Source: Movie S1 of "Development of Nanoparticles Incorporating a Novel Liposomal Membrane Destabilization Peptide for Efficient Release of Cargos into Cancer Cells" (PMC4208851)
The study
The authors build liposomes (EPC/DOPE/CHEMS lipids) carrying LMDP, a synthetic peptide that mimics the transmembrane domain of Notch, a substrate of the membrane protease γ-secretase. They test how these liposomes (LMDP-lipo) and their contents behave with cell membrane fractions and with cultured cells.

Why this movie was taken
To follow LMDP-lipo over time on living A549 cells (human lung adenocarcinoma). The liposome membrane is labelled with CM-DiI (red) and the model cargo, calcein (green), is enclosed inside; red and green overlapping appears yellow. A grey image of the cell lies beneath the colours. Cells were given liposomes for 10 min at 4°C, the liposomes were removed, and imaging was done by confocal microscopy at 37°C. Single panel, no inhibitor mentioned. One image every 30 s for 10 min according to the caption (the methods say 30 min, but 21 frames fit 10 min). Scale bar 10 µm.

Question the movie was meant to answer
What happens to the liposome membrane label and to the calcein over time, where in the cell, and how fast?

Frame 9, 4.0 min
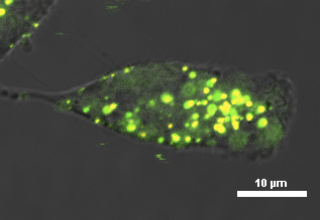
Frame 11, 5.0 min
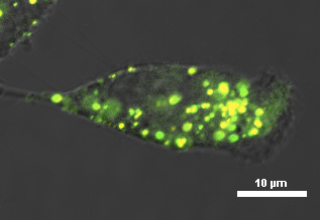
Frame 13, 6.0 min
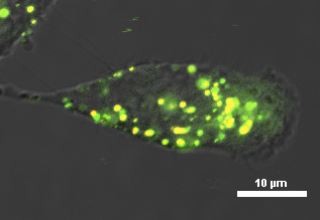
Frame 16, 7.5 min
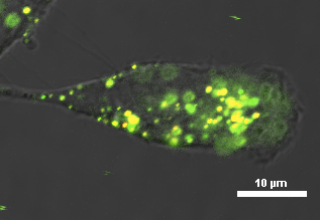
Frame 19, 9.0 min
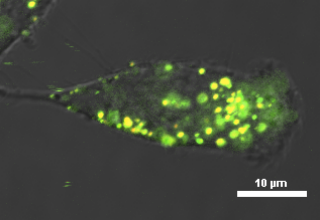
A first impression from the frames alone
At one mid-cell site a compact dual-labelled body seems to become a lipid-rich pole beside a spreading calcein lobe. Seen: a bright, round dual-labelled body lies here at 3.5-4.5 min and elongates by 5.0 min. At 5.5 min a broad, paler calcein body is here. From about 6.0 min a compact CM-DiI-bearing spot sits beside or within a paler calcein body. By 8.0-8.5 min the spot forms the rear end of a calcein-rich oval. At 9.0 min the calcein part spreads, and by 10.0 min a bright spot and small fragments remain. Everything stays within about 2 µm while nearby bodies move far more. The notes treat these as separate objects. Inference: if this is one compartment, it is the movie's best candidate for lipid and cargo parting inside one endosome, through lipid collapsing into a domain, swelling of the lumen, or fission of calcein-rich carriers. Replacement by a second compartment or a focal change is possible.

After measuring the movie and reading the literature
Bright dot beside pale blob: parting not shown
In one cell, a bright two-colour dot sits beside a paler green blob for about four minutes, but the dot is also bright in green and the images are too crowded and too far apart in time to show that dot and blob were ever one compartment.

The cell holds dozens of compartments carrying liposome lipid and calcein. Does one of them, at a mid-cell site, part its lipid from its cargo? To decide this needs z-stacks, faster frames, unclipped channels and a membrane marker. None is available, and the finding is one site in one cell.

The scene is largely as described. A compact body bright in both labels is present in frames 8-10, elongates at 11, and a broad pale body is there at 12. In 8 of 8 frames from 14 to 21 a compact spot sits beside a pale lobe. Such stillness is rare, 3.8% of 472 spot starts.

The parting itself is not seen. The supposed lipid pole has green at or near the display ceiling in 8 of 8 frames, and more green than the lobe in 7 of 8. The merge also misleads: its green carries red, with an R/G floor near 0.38, and 44% of bright green pixels are clipped. Dim bodies therefore look green and bright ones yellow. An isolated neighbour changes from R/G 0.80 to 0.39 as it fades, without any split.

Whether spot and lobe were one body cannot be settled. At frame 13 a bright spot lies outside the lobe's centre while a dim red maximum lies inside it; either could become the frame-14 spot. A 5-px linking rule favours the inner one, which speaks against my reading. Yet 74% of spots have a neighbour within 7.5 px in the next frame and 61% still do at a 5-frame lag, so links at 30 s mean little. Two pale discs are at the site in frame 15. Spots lie beside pale areas no more often than in time-shifted data, 410 of 662 (62%) against 59-62%.

Defocus is plausible but not established. Across the cell, pale discs exchanged with compact bodies in 8 of 79 and 6 of 76 cases, no more than time-shifted pairs. The neighbour that widens into a hollow disc also loses summed green, so content loss remains open. The lobe is low in red even for its brightness (6th-17th percentile), so a real difference in composition is possible.

Fig. 7a happens to include the upper part of this site. It shows faint red in the pale body; the authors follow another dot and read its fading as release. Parting within single endosomes is known for RNA nanoparticles (PMC12217163).

My judgement: crowded separate compartments seen through a clipped merge, about 0.65; true parting inside one compartment, about 0.1. Cause and compartment identity are untested.

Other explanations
1. Two attached compartments of truly different composition, the lobe CM-DiI-poor: about 0.2. For: 8-frame pairing; lobe R/G at 6th-17th percentile for its brightness; R 94 with G clipped at frame 18. Against: clipping and the colour floor prevent true ratios; Fig. 7a shows faint red in the frame-12 pale body.
2. One compartment whose lipid gathers at a pole while calcein spreads: about 0.1. For: smooth frames 8-12; the 5-px link to the lobe's own red maximum. Against: spot calcein at or near the ceiling in 8 of 8 frames, another candidate forerunner at frame 13, several pale bodies at the site.
3. Calcein-rich carriers budding off: about 0.03. For: small bodies to the right at frames 19-21. Against: they carry red too, and no parent link can be made at 30 s.
4. Cargo release into the cytosol, the authors' reading of fading dots: about 0.02 here. For: paling at frames 11-12; falling summed green in one neighbour. Against: bounded pale body that brightens again by frame 18.
Defocus alone is a contributor, not established (see above). Bleaching: whole-cell green falls about 7% over frames 6-21, too little to explain the site.

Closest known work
PMC12217163 (opened): dual-labelled lipid nanoparticles in HeLa cells; lipid (BODIPY-MC3) and RNA segregate within single endosomes and between endosomes. Same: the idea proposed by the first reader. Different: ionisable-lipid RNA particles, super-resolution, endosome markers. What would be left as new is the same parting for calcein liposomes followed in time, which this movie does not show; so nothing new is established.
PMC4208851 (source, opened): same cell and site in Fig. 7a; fading of another dot read as release.
Seen in search results only, not opened: PMC12958344, PMC11936020, PMC4376389.

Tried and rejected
First blob-based association count: missed the site itself, so its 0.068 is not evidence; replaced by the mask test of a check.
Claim that the spot arrived from the side: withdrawn. Checks give two possible forerunners at frame 13, and linking is barely above crowding.
Claim that pale bodies in general are defocused compact ones: withdrawn. 8 of 79 and 6 of 76 transitions against 7-18% time-shifted. The search misses off-centre or moving bodies and so is weak in both directions.
The ring-to-compact change at frame 20 (R/G 0.50 to 0.87) may be refocusing or another arrival; not used as proof.
Unmixing gives only excess red, not true CM-DiI; mass balance fails because of clipping and neighbours.

